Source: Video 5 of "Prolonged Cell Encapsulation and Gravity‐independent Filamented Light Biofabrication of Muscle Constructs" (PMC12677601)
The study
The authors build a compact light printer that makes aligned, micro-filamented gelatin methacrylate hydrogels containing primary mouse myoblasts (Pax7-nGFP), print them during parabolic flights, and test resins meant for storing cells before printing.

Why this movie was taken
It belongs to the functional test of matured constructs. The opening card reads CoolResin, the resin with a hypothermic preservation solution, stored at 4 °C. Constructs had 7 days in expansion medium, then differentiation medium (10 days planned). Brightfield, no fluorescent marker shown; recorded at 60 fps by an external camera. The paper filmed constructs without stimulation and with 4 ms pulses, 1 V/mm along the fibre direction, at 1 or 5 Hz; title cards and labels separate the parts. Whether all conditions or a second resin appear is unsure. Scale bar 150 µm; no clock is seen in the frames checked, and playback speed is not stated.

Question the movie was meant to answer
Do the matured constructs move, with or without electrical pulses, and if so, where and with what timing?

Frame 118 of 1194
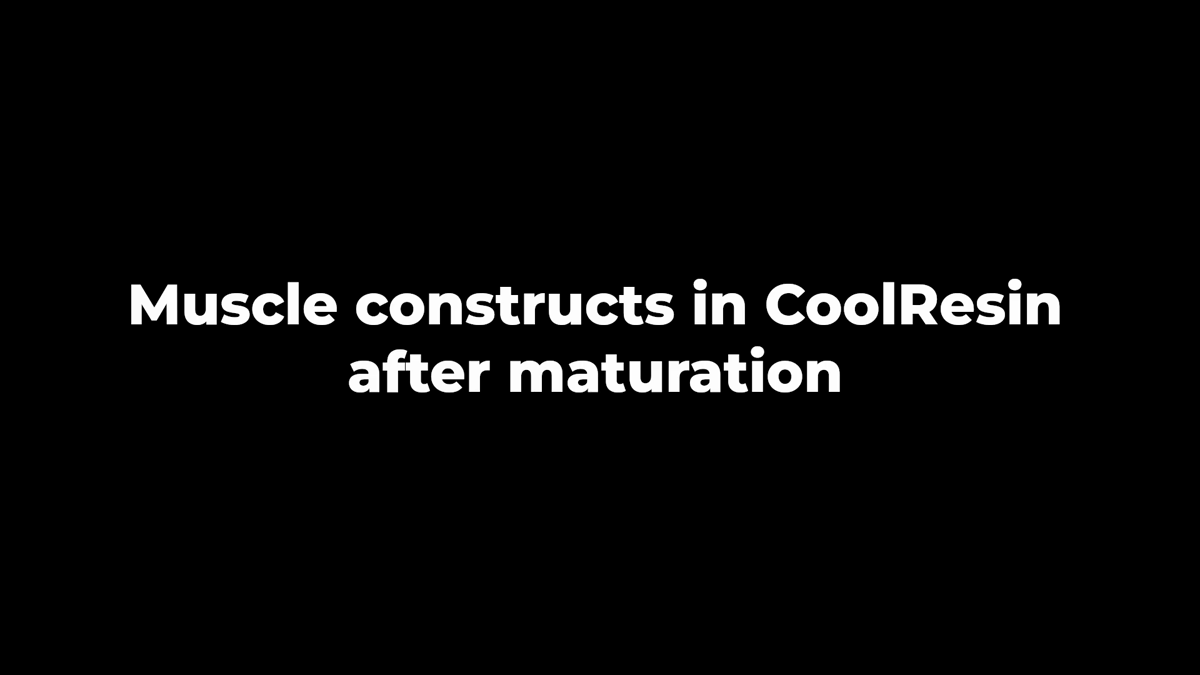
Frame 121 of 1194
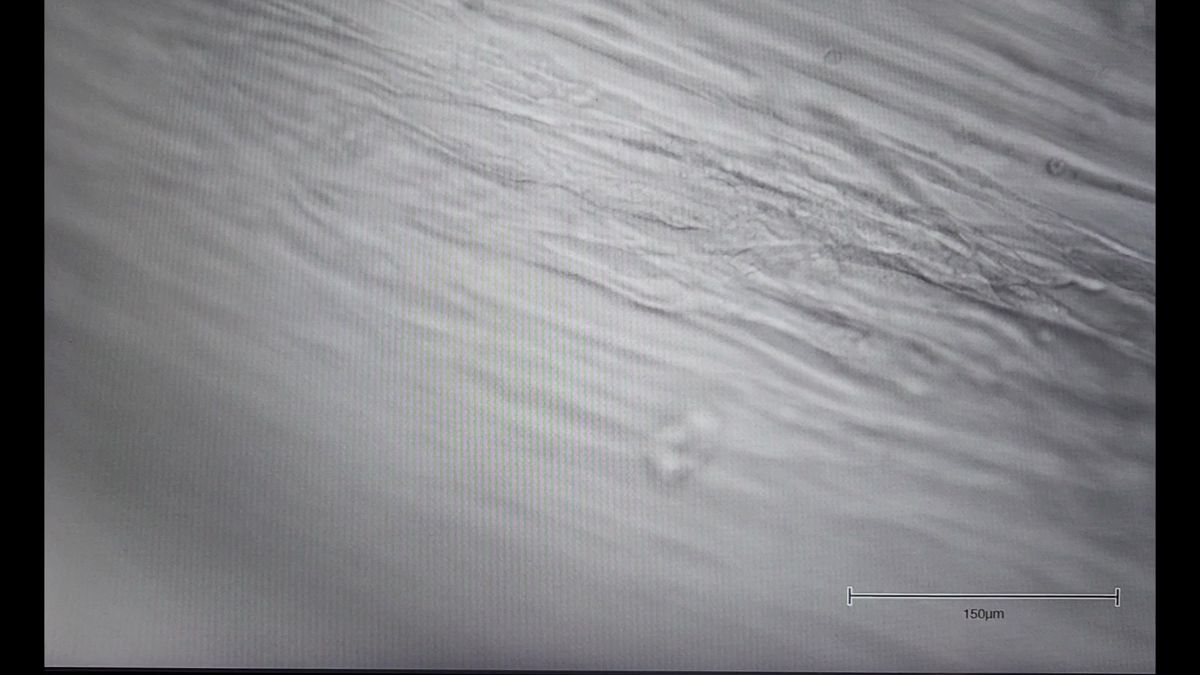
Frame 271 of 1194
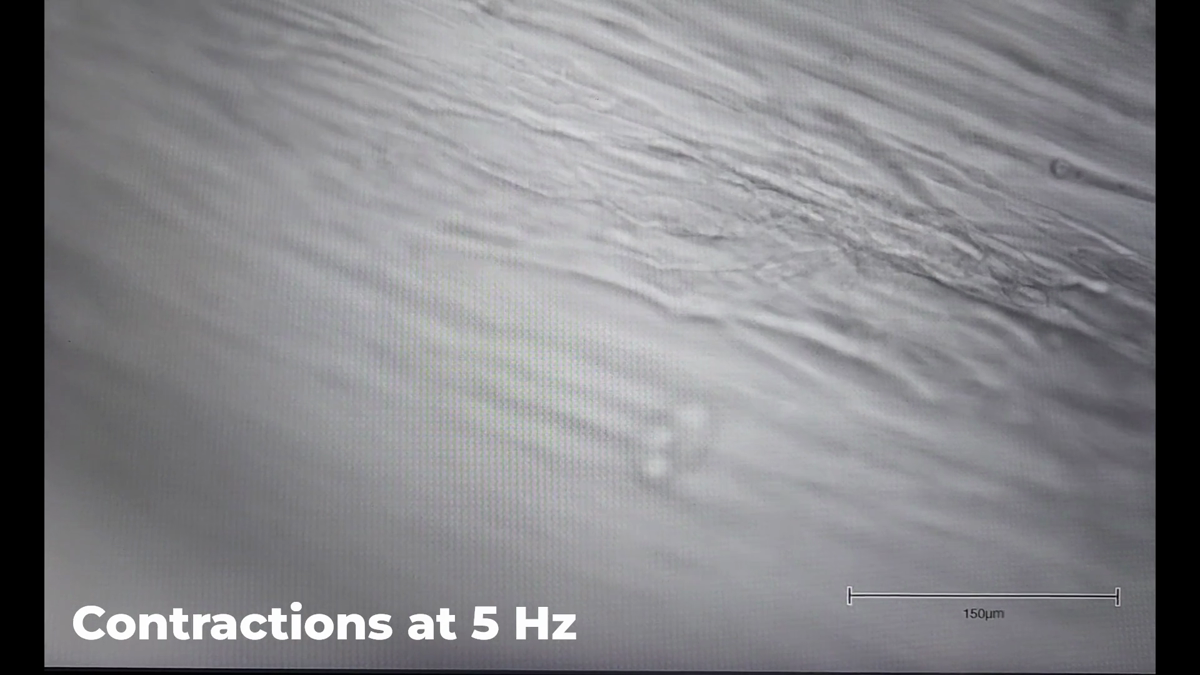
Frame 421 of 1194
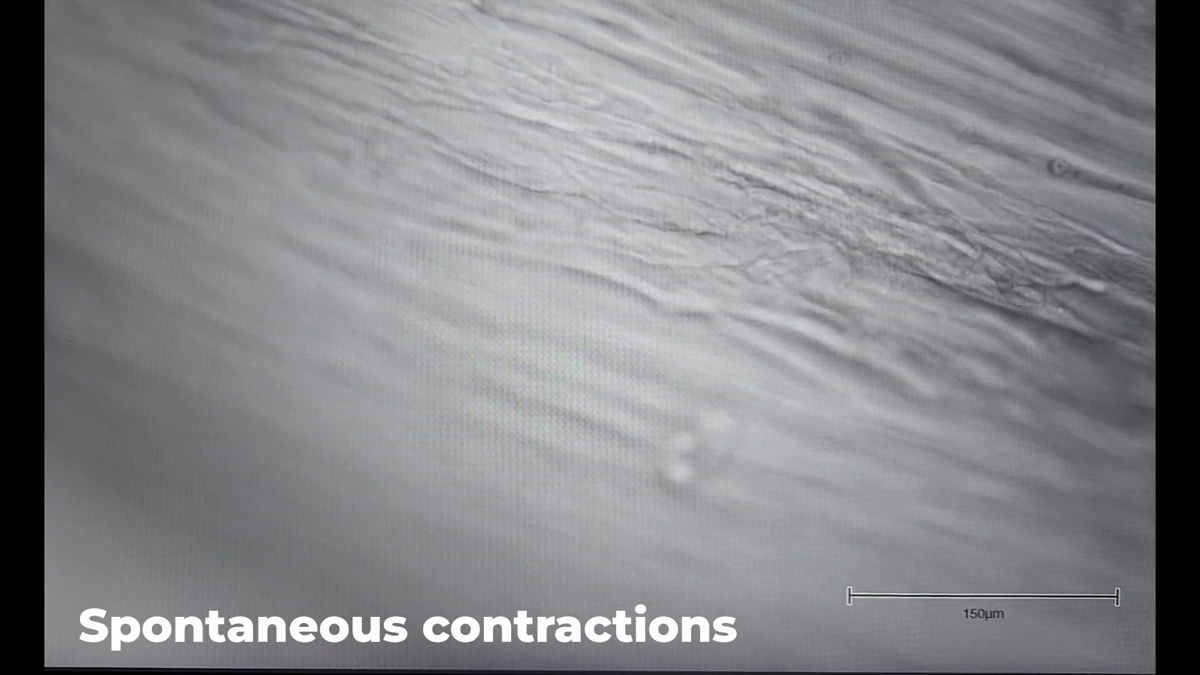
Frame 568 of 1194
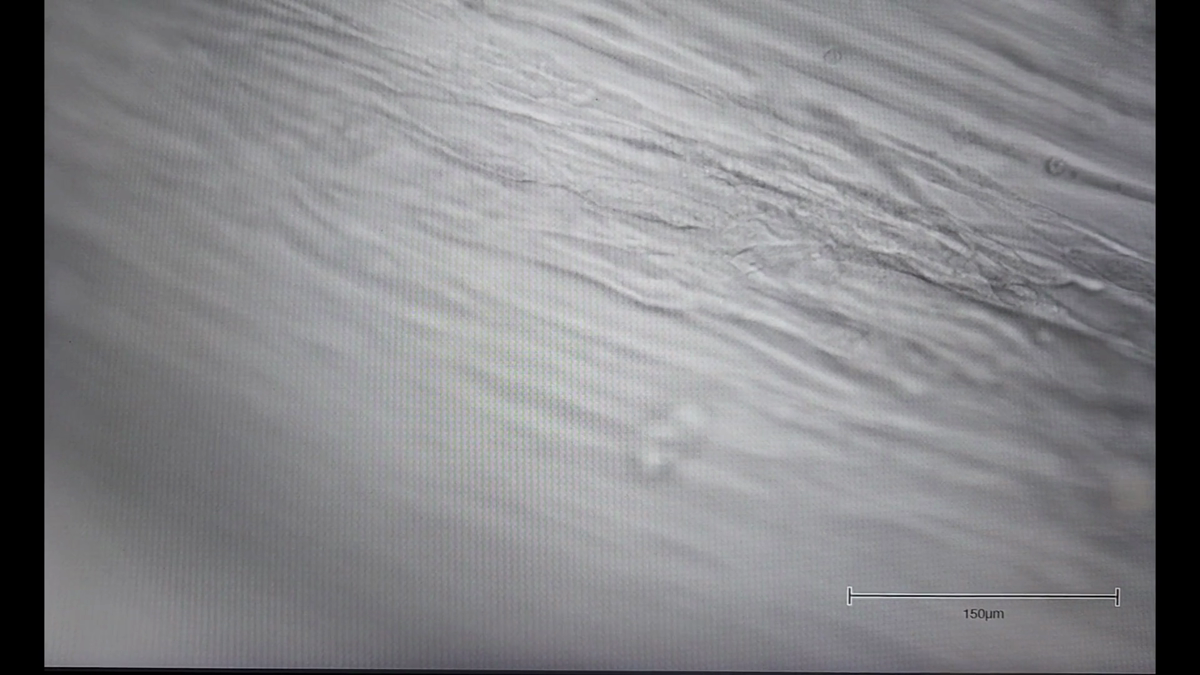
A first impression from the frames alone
Neighbouring myotubes answer the same 5 Hz train at different ratios: bundle 1:1, paired bodies mainly 4:1. Seen (notes): the bundle moves every 6 frames, while the paired bodies swing 10-15 µm mainly every fourth pulse, with smaller swings midway. Known: excitable cells paced near or beyond their recovery time can drop to subharmonic responses. Inference: four pulses span 24 frames, almost the local unpaced period (22-26 frames). The field may therefore be locking an intrinsic oscillator at 4:1, not simply failing to capture a slow-recovering myotube. The midway swing may be the opposing myotube group that also pulls between the main pulls at rest. The unpaced ticking of cultured skeletal myotubes would then be an entrainable pacemaker.

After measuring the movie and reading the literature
Neighbouring lab-grown muscle areas skip different pulses
In one patch of printed mouse muscle given five electrical pulses a second, one area moved at 17 of 20 pulses, an area nearby at 8 of 20, and a spot between them swung fully at only 6 of 20, first at every fourth pulse and then out of that pattern.

What could not be tested comes first. No calcium or voltage was recorded, the pacing rate was not varied, and no second CoolResin site at 5 Hz exists. So the cause is open, and everything below concerns one site and twenty pulses.

The different response ratios are seen. The left field moves at 17 of 20 pulses, the mid bundle at 12, the lower edge and right bundle at 8, and the paired bodies swing fully at 6. The bodies' steps at successive even pulses are 22, 2, 22, 8, 23, 9, 23, 8, 20 and 18 px; five tracker settings agree, and the alternation is unlikely by chance (exact p = 0.004, chosen after seeing the data). Two corrections are needed. The fourth-pulse rule holds for five full swings, then a near-full one comes after only two pulses. And the bundle is not uniformly 1:1: its left part is near 1:1, its middle mixed, its right part mainly 2:1. The bodies are best described as 2:1 with large and small swings. The CryoResin clip at 5 Hz shows almost no subharmonic, so a camera or display beat is excluded.

The entrained-pacemaker reading is not supported as written. The regular pulls at rest, six of six before pacing, go left and stay local to the bodies; the paced swings go right and carry the lower-left field. Rightward events at rest are irregular. The agreement in period therefore compares opposite movements. A fixed recovery time near 24 frames is contradicted by the single 12-frame interval.

The best account is unequal following of the train by neighbouring areas, summed mechanically at the bodies. Neighbouring tracks explain 65% of the horizontal motion. Against it, neither the lower edge nor the left field alternates as the bodies do, so the large/small alternation is left unexplained. An opposing left-pulling group locked at 4:1 remains possible: leftward dips tend to be deeper after small swings. But none reaches the depth seen at rest, they come after the small swing rather than during it, and rebound could produce them.

The paper calls the response synchronous; Figure 7C shows an uneven CoolResin trace at 5 Hz without comment. Unequal pacing of adjacent cells with alternation is known in pulmonary-vein cardiac cells, and every-other-pulse responses are known in adult skeletal fibres under alternating polarity. What is left as new is a short 4:1-looking stretch in cultured skeletal myotubes. It is chiefly a caution that a single displacement trace can hide pulse skipping.

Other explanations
1. Local pacemaker entrained 4:1 (as written), about 0.08. For: rest period 24.4 frames before pacing (27 after). Against: 6 of 6 regular rest pulls before pacing are LEFTWARD and confined to the bodies; the paced swing is RIGHTWARD and carries the lower-left field. Rightward rest events are irregular (intervals 12-24 before, 22-42 after). 24 is also a multiple of 6, and the sixth full swing breaks the pattern. The decisive test (change the pacing rate) cannot be run.

2. Opposing left-pulling group locked 4:1 and blunting alternate swings, about 0.12. For: leftward dips follow small swings at 297, 321, 349, 375; dip depth after the four small swings is 5.9, 9.7, 7.8, 6.2 px below rest level, after the five large 2.9, 6.2, 4.2, 4.4, 2.1; leftward residuals at 321-325, 345-349, 367-373. Against: 0 of these dips reach rest depth (11.9-20.0 px, n = 6); they come after the small swing, not during it; starting from a smaller swing alone may deepen them; the dip after the full 389 swing is also deep (9.4).

3. Fixed recovery time near 24 frames, below 0.05: contradicted by one near-full swing after 12 frames.

4. Alternating stimulus polarity exciting different fibre ends (known in adult fibres, PMC4743112), about 0.05: would give 2:1 in antiphase places, not 4:1; 0 of the lower-edge, right-bundle and body responses fall on odd pulses, and no antiphase region was found. The single-transistor driver in Methods suggests one polarity.

5. Camera/display beat or tracker error, below 0.03.

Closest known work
PMC3930634 (opened): nearest. Adjacent mouse pulmonary-vein cardiac cells answer one 2-3 Hz field train differently (full pacing, partial pacing, large/small alternation), and spontaneous calcium activity impairs pacing. New here only: skeletal myotubes, seen as motion, with a 4:1-looking stretch.
PMC4743112 (opened): adult mouse skeletal fibres whose ends respond to every other stimulus when polarity alternates, because action potentials do not propagate. Same: skeletal muscle, every-other-pulse responses beside normal fibres. Differs: polarity alternation, adult fibres, no 4:1.
PMC3534077 (opened): C2C12 myotubes at 1 Hz follow the pulses.
PMC5095645 (opened): spontaneous action potentials in rat myotubes, no pacing in passages read.
PMC12820078 (opened): stimulated human myotubes, beat amplitude only.
Eight searches of titles and abstracts found no 2:1 or 4:1 report in cultured myotubes; weak evidence of absence.

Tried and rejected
Camera/display beating (CryoResin clip and left field). Tracker choice (5 of 5 settings agree). Bodies as passive marker of one neighbour (R2 left 0.21, lower edge 0.53, both 0.53). Unperturbed rest rhythm through pacing: extrapolation predicts pulls near 422 and 446, observed 435 and 463 (onsets 433 and 463); with 22-26 frame jitter over six cycles this cannot decide. Matching Figure 7C to this site by eye: inconclusive. Dense flow is unreliable near label text and the dark lower border; used for direction and spread only.

